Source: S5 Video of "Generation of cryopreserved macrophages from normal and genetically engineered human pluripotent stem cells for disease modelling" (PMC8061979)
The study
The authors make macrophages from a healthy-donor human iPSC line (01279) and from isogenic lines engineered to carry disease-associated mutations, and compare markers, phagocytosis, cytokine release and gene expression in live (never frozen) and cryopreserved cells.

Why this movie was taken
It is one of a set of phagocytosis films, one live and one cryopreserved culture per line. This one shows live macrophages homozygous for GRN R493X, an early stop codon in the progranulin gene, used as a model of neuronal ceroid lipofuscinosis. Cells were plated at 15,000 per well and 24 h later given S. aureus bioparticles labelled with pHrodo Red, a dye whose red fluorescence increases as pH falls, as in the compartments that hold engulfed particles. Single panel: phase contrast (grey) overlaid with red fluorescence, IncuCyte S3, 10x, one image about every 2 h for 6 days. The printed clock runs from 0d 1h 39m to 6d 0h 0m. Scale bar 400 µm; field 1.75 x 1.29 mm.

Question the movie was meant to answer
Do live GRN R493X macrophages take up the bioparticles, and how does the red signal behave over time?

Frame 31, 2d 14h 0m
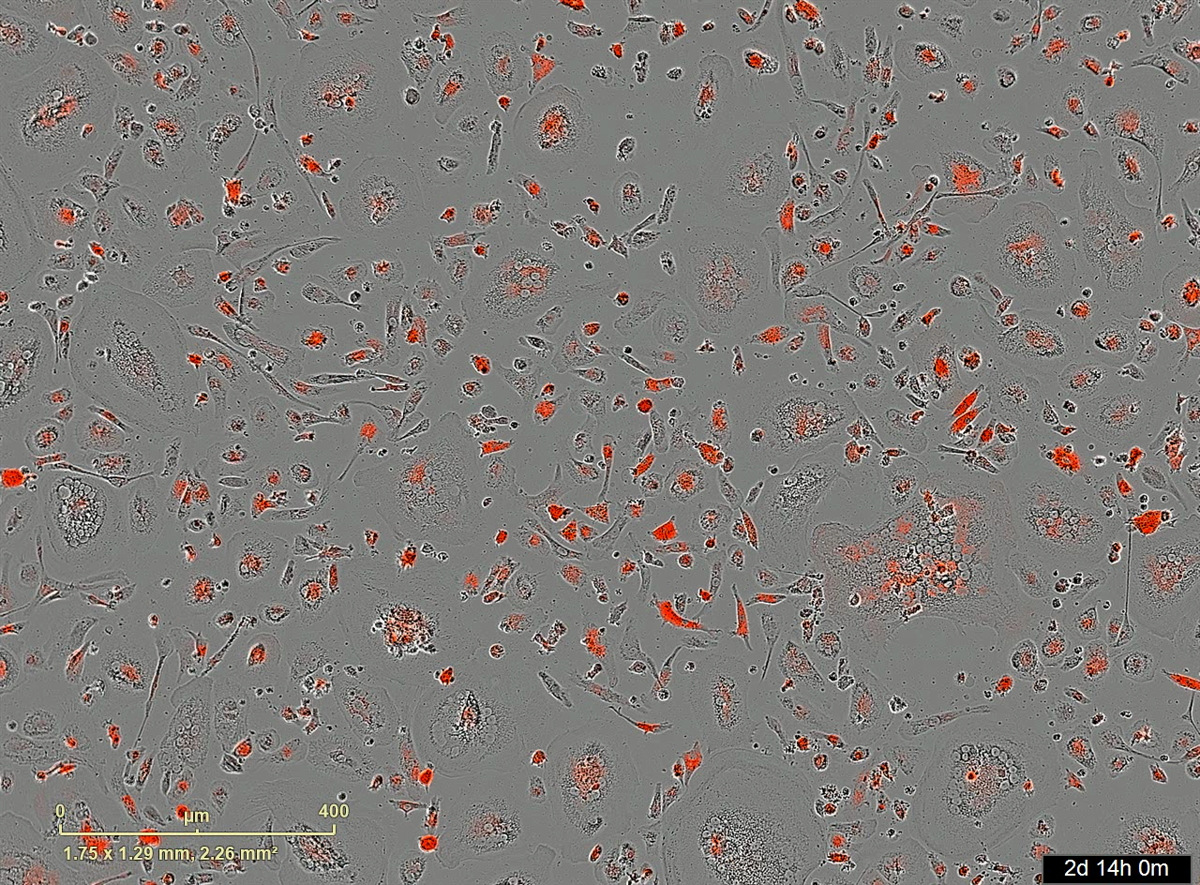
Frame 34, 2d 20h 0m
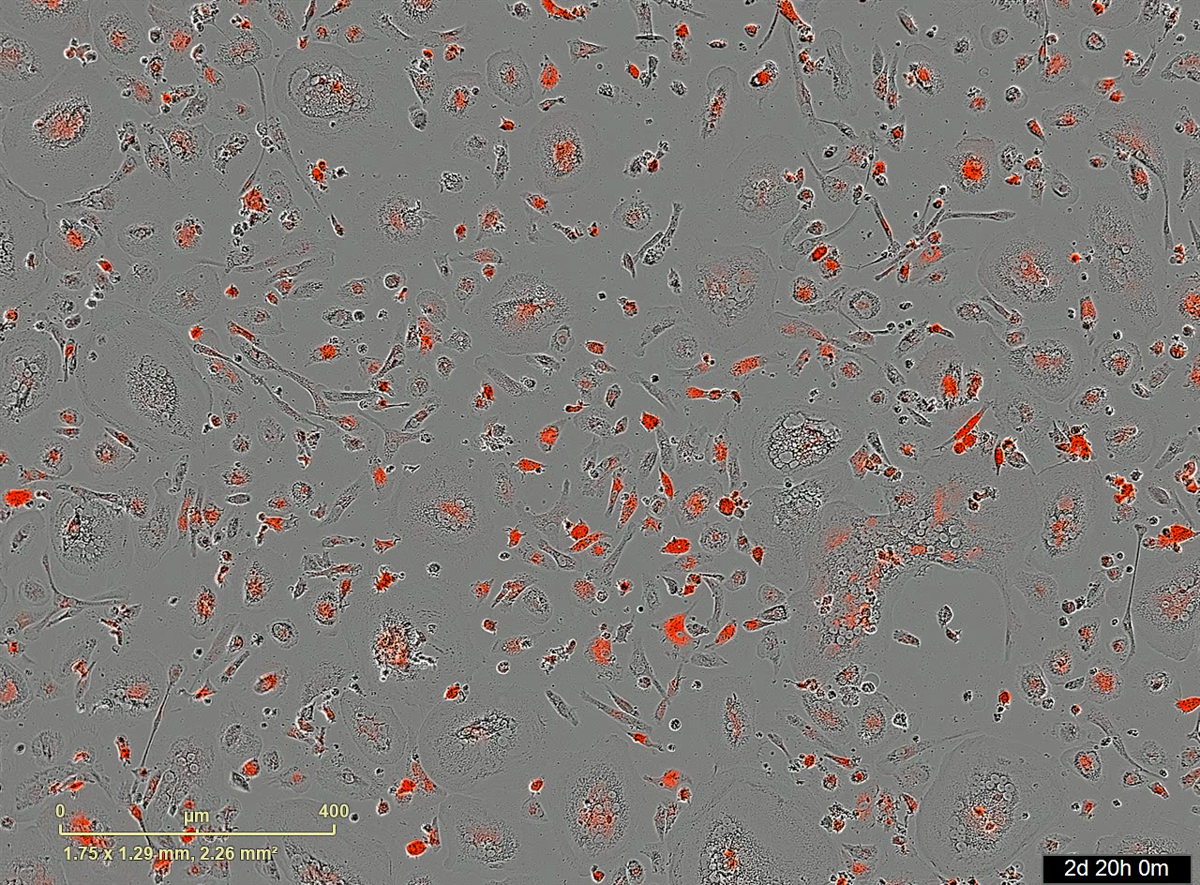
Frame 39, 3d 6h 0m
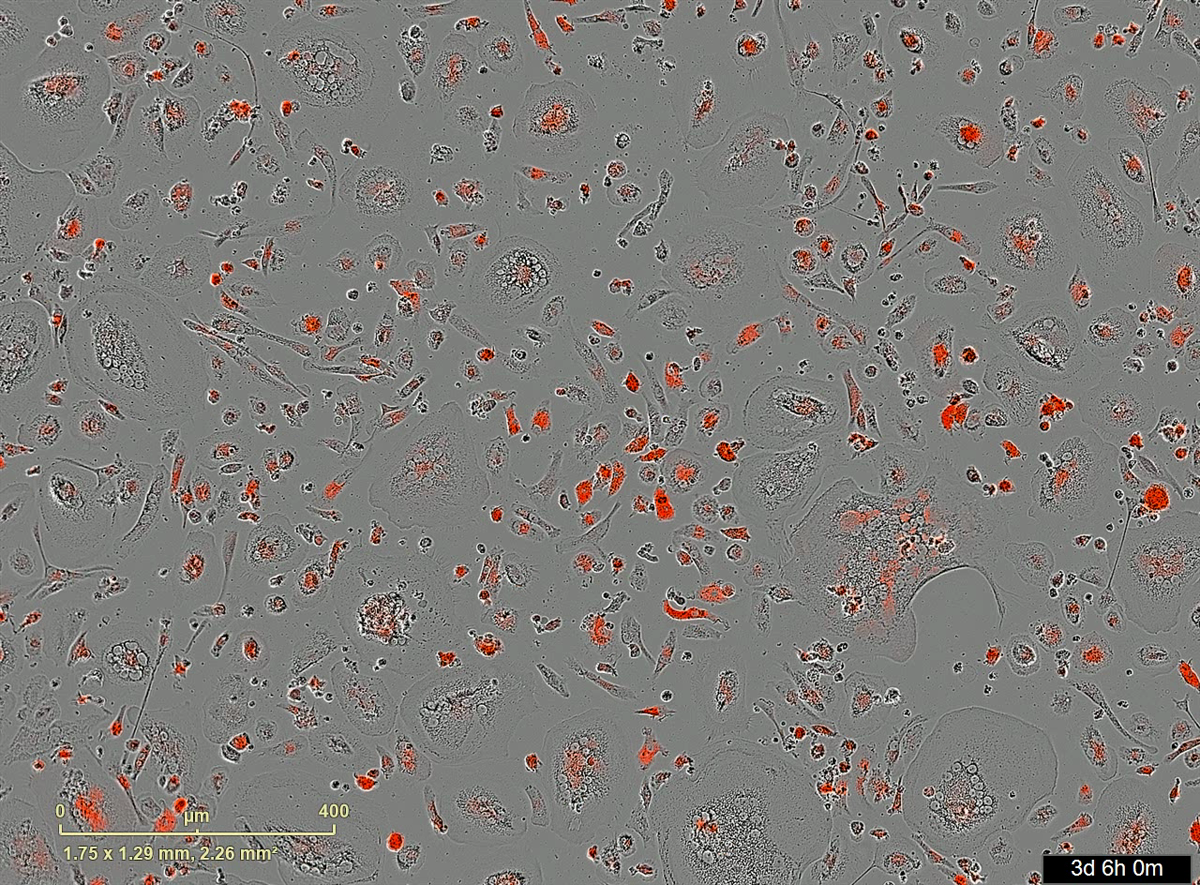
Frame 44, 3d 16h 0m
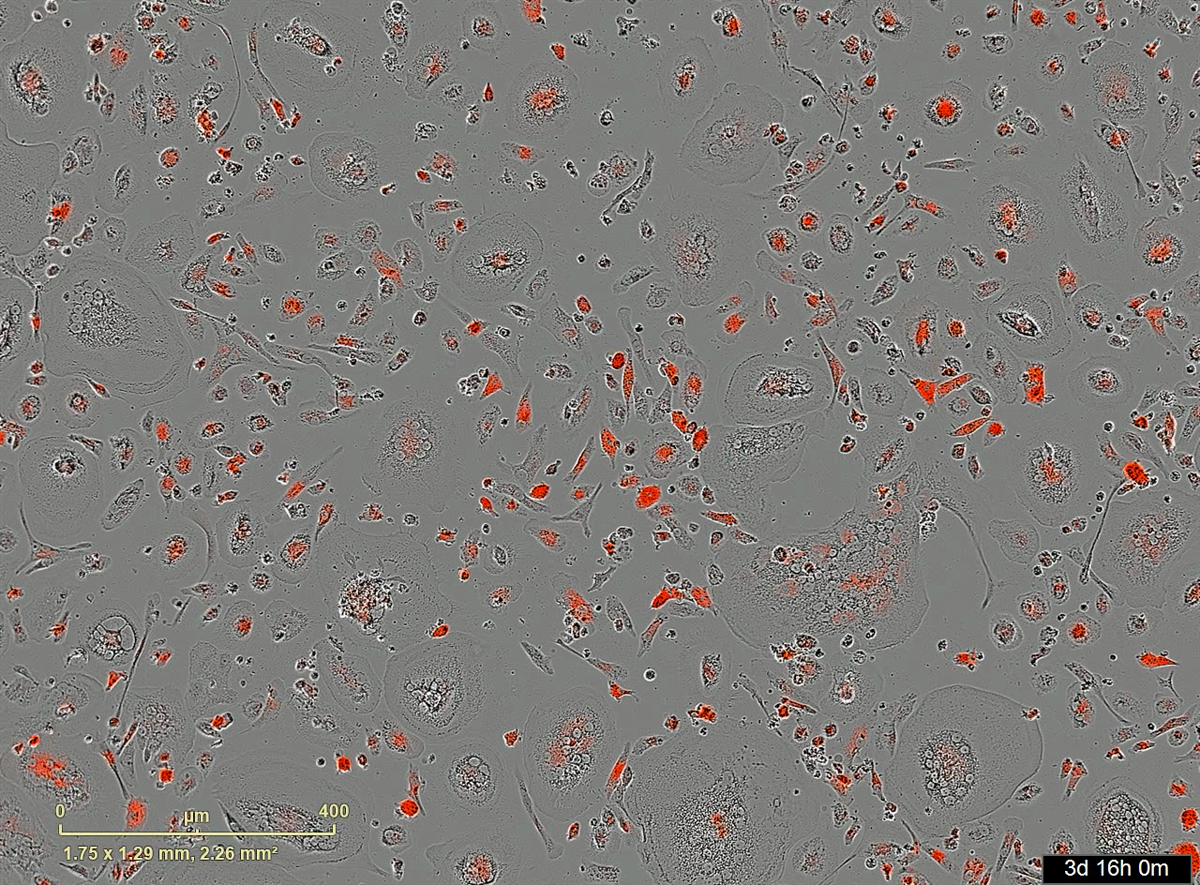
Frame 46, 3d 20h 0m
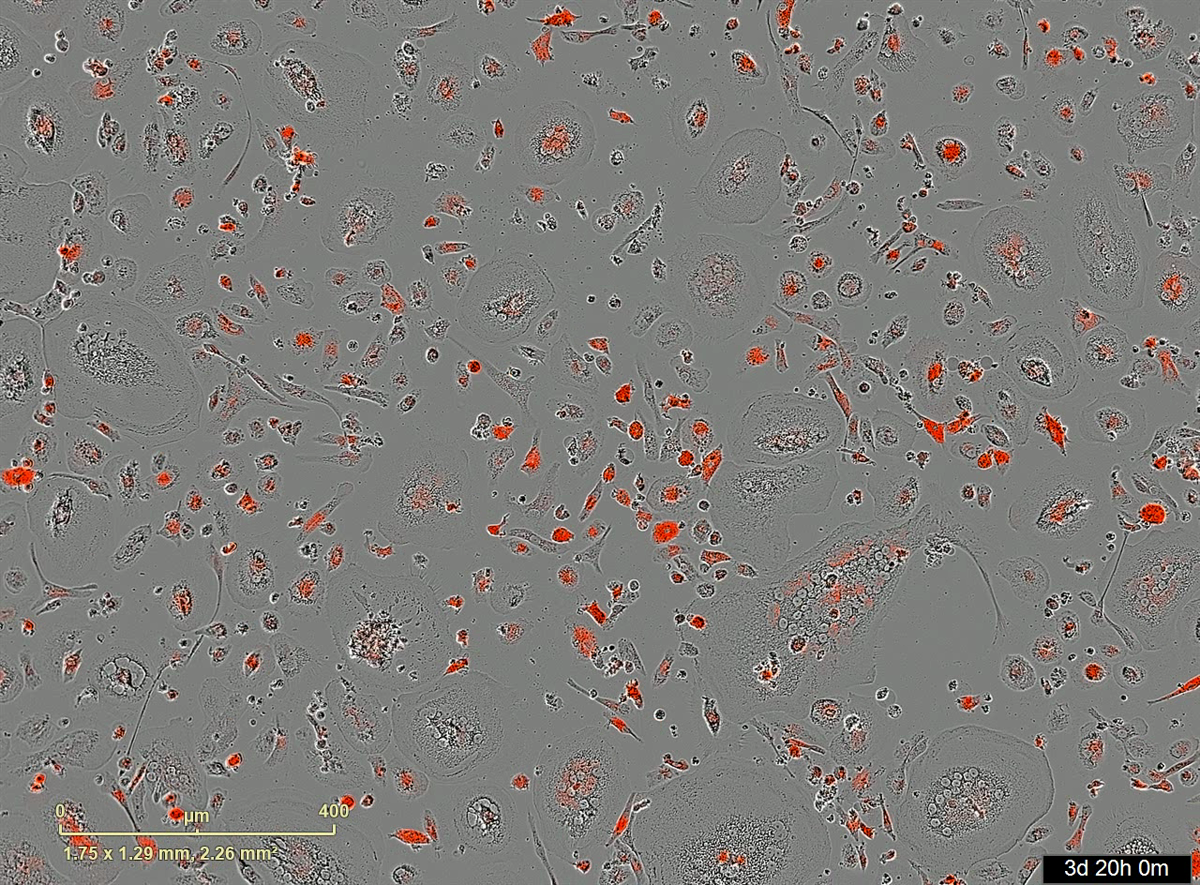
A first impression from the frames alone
The giant cell's many uniform round 'vacuoles' may be nuclei of a multinucleated giant cell. Seen: when the giant cell flattens, its core resolves into dozens of round, evenly outlined profiles of similar size. pHrodo patches lie mostly between or over them and do not fill them. By the scale bar they are roughly nucleus-sized. The notes called them vacuoles throughout. Established: macrophages can fuse into giant cells with many nuclei, and nuclei exclude phagosomes. Inference: many profiles may be nuclei that become visible as the cell thins. That would explain why vacuole prominence tracks cell shape. It would also make this a fusion product and weaken 'reversible vacuoles' as evidence about lysosomes. The lobed clear vacuole at 120 h and the crowded clear compartments in the cell above at 66-74 h look different and are probably true vacuoles.

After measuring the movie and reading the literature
Giant cell "vacuoles" are probably many nuclei
In a film of human stem-cell-derived macrophages eating fluorescent bacteria particles, four large cells that were examined each contain 9 to 16 measured round bodies that look like nuclei with nucleoli, so the bubbles first noted as vacuoles are probably mostly nuclei, although no DNA stain exists to prove it.

No DNA stain or lysosome marker exists for this film, so the identity of the round bodies rests on appearance. Those deciding tests cannot be run here.

Macrophages can become multinucleated, and nuclei in thin living cells appear in phase contrast as smooth ovals with dark nucleoli. When the giant cell flattens, its core shows many such profiles. I measured 64 profiles in four large cells: 61 have a darker centre and mean diameter is 11-12 um in each cell. The picks were by eye. Random points in the same cores also pass the spot test in 60-62% of cases, but with weaker spots and outlines. Red is lower inside than around the profiles in the giant cell and its neighbour; the other two cells had too little red to test.

The strongest case is a cell at the bottom edge. It shows about 12-20 dotted ovals (14 measured), in frames 29-45 as a ring or horseshoe around a central pHrodo patch. That is the arrangement described for Langhans giant cells.

Some evidence cuts the other way. Foamy MECP2 cells have profiles of the same mean size, and 5 of 9 had a dark centre. The lobed compartment at frame 60, which I take as a true vacuole, contains a dark mark. Vacuoles are better separated by irregular or polygonal shape, wider size range and weaker average spot than by any one number. My automatic detector failed its positive control, so nothing was counted across lines.

One of four other movies opened shows similar profiles clearly: an SNCA A53T cell (8 measured, 10.9±2.1 um, weaker spots, no red exclusion). The feature is therefore not shown to be GRN-specific.

How the cells became multinucleated is untested. The giant cell is already large in the first frames, no clear merger was seen at 2 h sampling, and failed division is an alternative described in mouse progenitors. The link between visibility and cell thickness was not measured.

The paper's text does not mention giant cells or vacuoles; Fig 5 and S4 Fig plot red intensity only. The nearest paper opened, PMC9986822, already tested pHrodo S. aureus uptake by human multinucleated macrophages. What remains is an ordinary correction: for these four cells, the round profiles should not be used as evidence for reversible lysosomal vacuoles until a nuclear dye has been tried.

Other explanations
1) Phagosomal or lysosomal vacuoles, about 14%. For: pHrodo-low vacuoles exist in these films, mean size overlaps (MECP2 11.7±4.1 um), a dark mark can occur inside a vacuole (frame 60), and progranulin loss affects lysosomes. Against: the clear vacuole examples are irregular or polygonal, more variable, with a weaker average spot (-11±26), or are filled with red. 2) Engulfed cells or apoptotic bodies, about 3%: refractile dark bodies lie on or in the cell but look different. 3) Texture and display sharpening, about 3%: random points in the same core give weaker rims and spots, and dotted ovals recur in sampled frames for days. 4) If nuclei, failed division instead of fusion, about 30%: not excluded; reported in mouse progenitors. 5) Overlapping separate cells: unlikely in the bottom cell, where one lamella surrounds the group; less certain in the giant cell.

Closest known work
Nearest, PMC9986822 (passages opened): human Langhans-type, foreign-body and osteoclast polykaryons, with pHrodo red S. aureus uptake and Hoechst. Same: multinucleated human macrophages offered the same type of particle. Differs: fixed 30 min assay, deliberately induced, no GRN mutation. What is left as new is only the setting: probable polykaryons in this iPSC GRN R493X culture, filmed for 6 days. PMC9035892 (passages opened): review; Langhans cells generally have under 20 nuclei in a circle or horseshoe, as in the bottom cell. PMC8016882 (passages opened): mouse monocyte progenitors become giant cells, with mitotic defects. PMC8080307 (searched, no match): iPSC macrophages. Abstract openings only: PMC6723258, nuclei in unlabelled phase time-lapse; PMC11464288 and PMC13174796, progranulin-deficient macrophages, no giant cells mentioned in the opening shown.

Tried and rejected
Rim-only template detector: 4 hits in the giant cell at frame 35 where 16 were picked, 0 clusters in all movies; it fails its positive control, so its counts are not evidence either way. First spot statistic fired on 52/60 random points and was dropped. Its replacement still fires on 60-62% of core points, so only magnitude and rim contrast are used. Misplaced picks: left cell and MECP2 redone in a check, SNCA in a check (misplaced SNCA picks gave 11.7±4.2 um, 5/9 dark, which shows that mean diameter is weak evidence). Single-cell nuclei as size control: not resolvable. Witnessed fusion: none clear.

